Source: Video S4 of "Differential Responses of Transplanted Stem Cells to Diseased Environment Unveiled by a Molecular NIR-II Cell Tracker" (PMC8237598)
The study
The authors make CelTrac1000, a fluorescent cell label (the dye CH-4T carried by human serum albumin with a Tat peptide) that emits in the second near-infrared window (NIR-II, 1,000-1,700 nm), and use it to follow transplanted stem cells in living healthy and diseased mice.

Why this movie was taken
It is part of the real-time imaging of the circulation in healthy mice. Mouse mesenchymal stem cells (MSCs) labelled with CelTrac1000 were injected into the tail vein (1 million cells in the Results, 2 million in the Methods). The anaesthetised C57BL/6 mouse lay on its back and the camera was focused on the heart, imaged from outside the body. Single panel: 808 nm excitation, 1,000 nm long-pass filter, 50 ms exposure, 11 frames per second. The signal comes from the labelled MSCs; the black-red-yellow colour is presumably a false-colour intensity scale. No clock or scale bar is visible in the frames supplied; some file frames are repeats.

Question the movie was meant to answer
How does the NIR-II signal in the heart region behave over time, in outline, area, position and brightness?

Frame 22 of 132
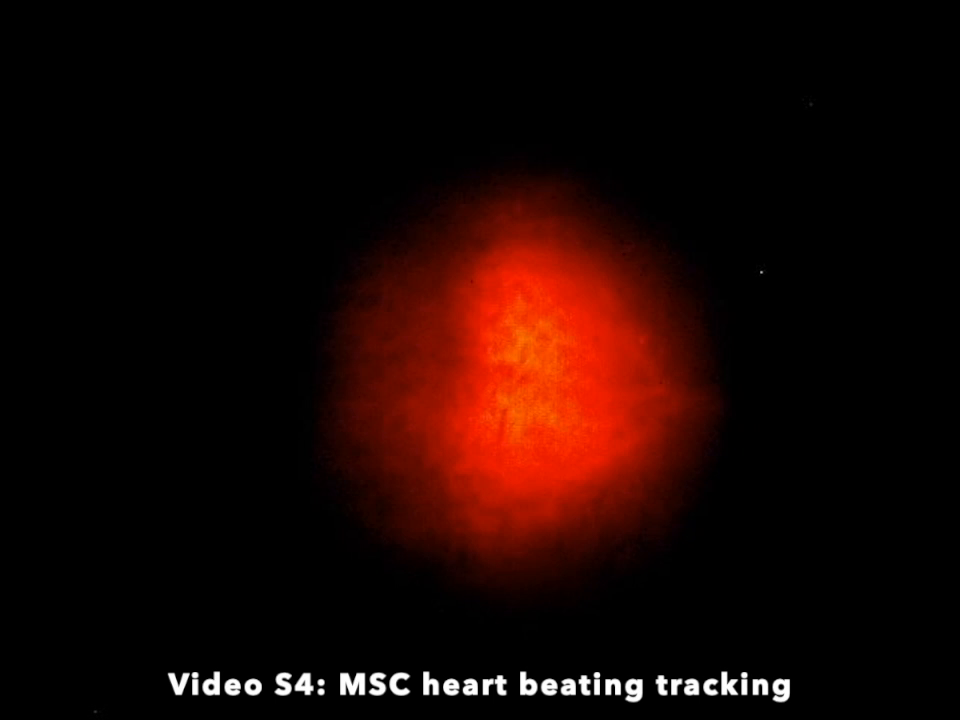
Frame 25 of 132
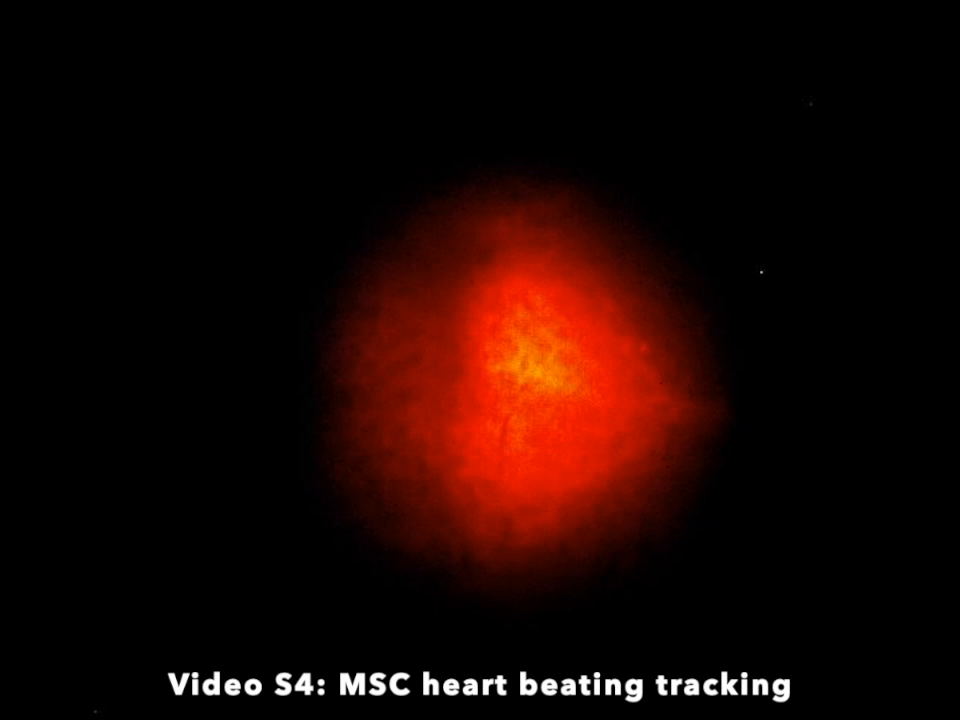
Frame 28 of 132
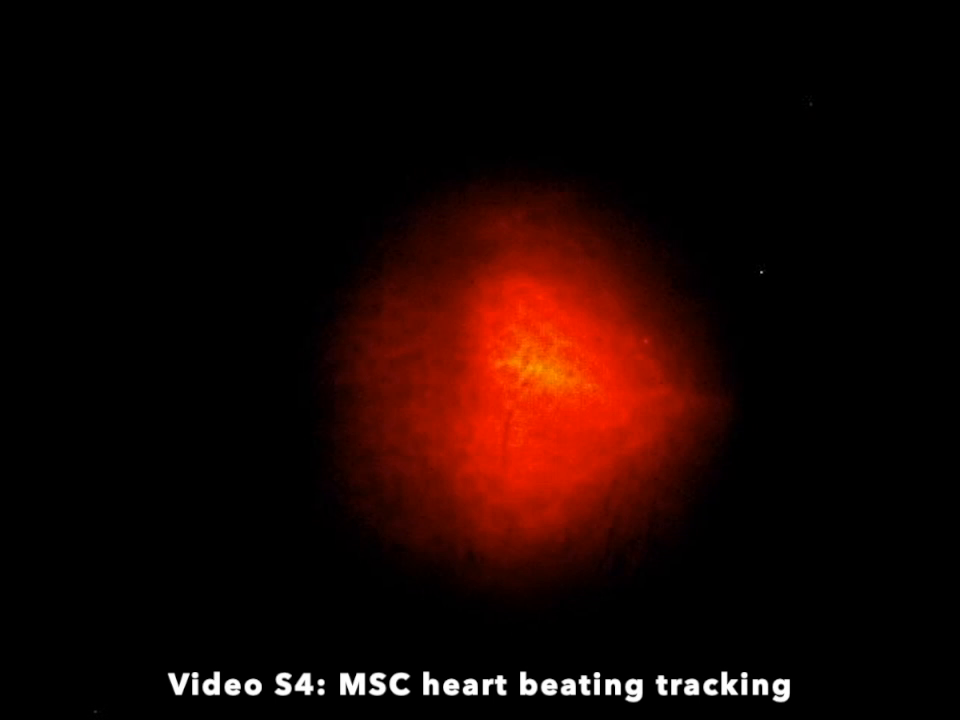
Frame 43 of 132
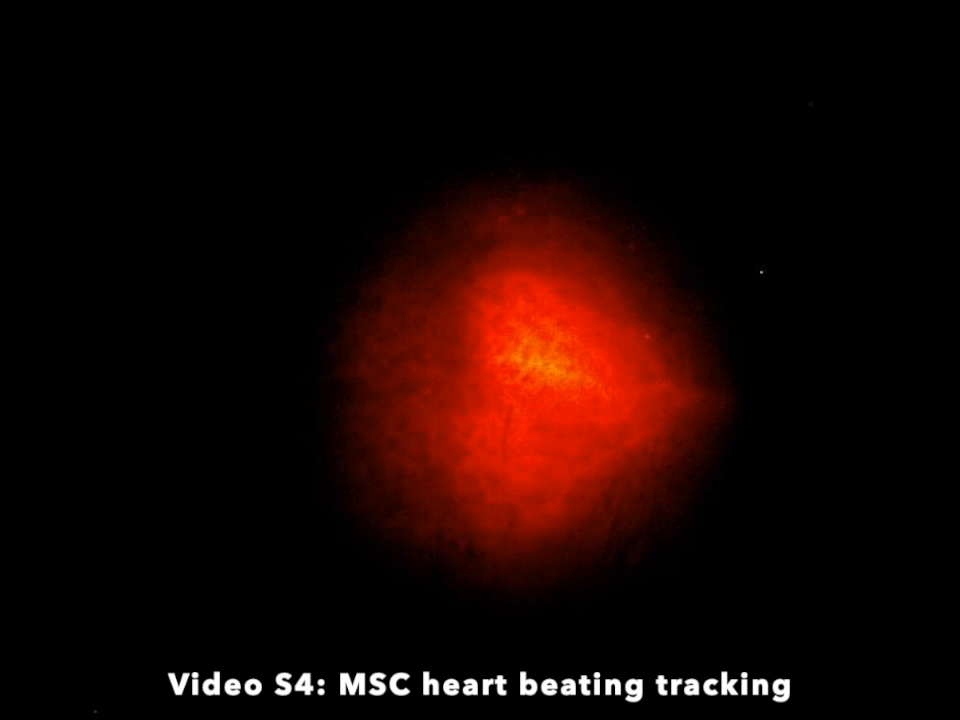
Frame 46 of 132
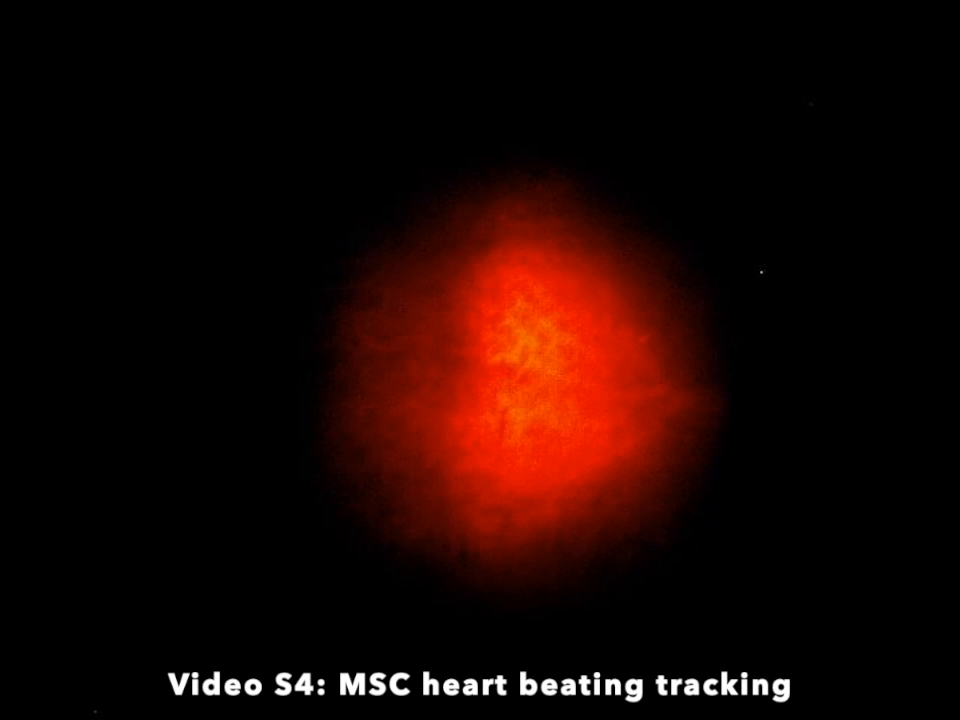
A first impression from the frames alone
A second bright region appears beside the core at each breath, perhaps the other lung. Frames: at rest there is one oblique core on one side of the wedge's axis. At frames 22, 46, 70, 97 and 121 a second bright patch appears on the other side, beside the dark line, and fades within one or two exposures. Its position recurs closely. Inference: a fixed second store of label, possibly the opposite lung or another part of the heart, becomes visible when inflation changes its depth, position or overlying scatter. A single beating chamber changing size does not readily explain a second region switching on.

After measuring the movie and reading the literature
Chest glow splits in two, probably with breathing
In one mouse filmed for five pulses, the single bright ridge in the chest became two bright patches at every pulse; the timing fits breathing better than the heartbeat named in the paper, but no breathing or heart trace was recorded and the organ is not proven.

Untested first: no heart or breathing trace, anatomy map or organ image exists for this mouse. What follows concerns one movie with five pulses.

Stem cells injected into a tail vein lodge mostly in the lungs, as the authors state. Half an hour later they filmed the chest and described the pulsing glow as a beating heart. The first reader saw a second patch at each pulse and suggested a second store, perhaps the other lung.

Seen: the patch is real. Of 44 exposures, six show two maxima at moderate smoothing, all within the five pulses; at coarser smoothing there is one such exposure per pulse. The patch region brightens in 5 of 5 pulses. But it does not switch on: it already glows at about three quarters of the core's level and rises 11-16% after motion correction. At finer smoothing a weak second maximum appears in 13 exposures, some at rest. The core dims in only 4 of 5 pulses, and the third pulse is weak throughout. The fairest description is one ridge splitting into two lobes.

A uniform shift, stretch or rotation of the rest image explains part of the change but leaves the patch too dim and the core too bright in 5 of 5 pairs. Uneven deformation or rotation in depth remains possible.

Inferred: breathing. Pulses come about 76 times a minute with long rests. A fast heartbeat sampled slowly could imitate the interval, but simulated ones are at least 3.4 exposures wide, against 1.2-2.0 for the patch and 1.9-2.6 for the whole image. Texture across the field also shifts and stretches at each pulse.

The nearest comparison is the authors' own lung movie, S3. Twenty of 22 breath frames show more than one maximum against 3 of 162 at rest, although heavier smoothing hides the split. They draw it as lobes moving at inspiration. The supplement's healthy supine mouse has a bright spot on each side of the chest from 5 min to 3 h, which makes two lungs plausible here, though it is another animal.

Figure 3i-l already pictures the two-lobed form as diastole and plots its area. So the event is in the paper under another cause; the split is not described.

I hold breathing at about 88% and mainly lung-held label at about 75%. Opposite lungs or neighbouring lobes cannot be decided. Moving lungs are ordinary biology; the value is a warning that a published heartbeat measurement probably measures inspiration. Simultaneous ECG and respiration traces, then excised organs, would settle it.

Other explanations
1. Heart diastole, the paper's reading (about 7%). For: focus on heart, area rises. Against: 76 per minute is far below usual anaesthetised mouse heart rates (established knowledge); 5 of 5 pulses too narrow for the simulated aliases.

2. One body moves or stretches. Affine warp plus gain lowers error from 20-24 to 10-14 units, so motion explains part of it, but leaves +20 to +33 at the patch and -15 to -39 at the core in 5 of 5 pairs. Uniform motion of the projected image alone is rejected; uneven motion or rotation in depth is not.

3. Skin shift. Nearby texture moves 5-9 px in x and 2-10 px in y, against about 67 px between maxima. Skin shift alone is rejected; deep motion is not, because texture may be superficial.

4. A fixed store unmasked by depth or scatter change, the first reader's mechanism (about 25% as main mechanism). For: recurrent place, partly in-place rise. Against: visible at rest; ridge dims in 4 of 5 events. Untested without depth or anatomy.

5. Display or splice artefact (about 2%). Triples are near identical, peak colour is 255,190,190, and rest-to-rest shifts are 0-1 px.

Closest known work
Nearest: PMC8237598 (source, opened), Video S3 and Figure 3f-g. Same: lung-held label, lobes separating at inspiration. Different: side-lying mouse; the authors do not apply it to Video S4. Left as new: that the published S4 'heartbeat' probably shows the same kind of motion.

PMC9204704 (opened): lung, not heart, is the main trapping site of intravenous MSCs. Different: bioluminescence, no breathing.
PMC10232761 (opened): says shortwave infrared imaging has been used to monitor vital signs; no two-patch event in the passages read.
PMC8322774 (not opened): 50-80% of cells localise in lung. PMC10769950 (not opened): 80-90 breaths per minute in lightly anaesthetised mice.

No paper found describing this event or correcting Figure 3h-l; ten title-and-abstract searches at most, open papers only.

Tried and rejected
- Cannot be run: ECG or breathing trace, micro-CT registration, excised organs of this mouse, free-dye and blood-pool controls.
- Scale test, S4: clean at sigma 10-12; at sigma 6, 13 of 44 exposures show two maxima, some at rest.
- Scale test, S3: clean at sigma 4-5; at sigma 3, 83 of 162 rest frames already show more than one, and at sigma 8 only 1 of 22 breath frames does. My earlier '17 of 17' used one scale and chosen rest frames; the full count replaces it.
- Rest-to-rest control: 0-1 px.
- Affine single body: residue in 5 of 5.
- Alias simulation: my first floor of 3.7 exposures becomes 3.4.
- S3 slow replay: crop missed the enlarged lung, not used. S2 saturated; S1 no usable pulse.
- Distance in mm: no scale bar in the movie, not given.

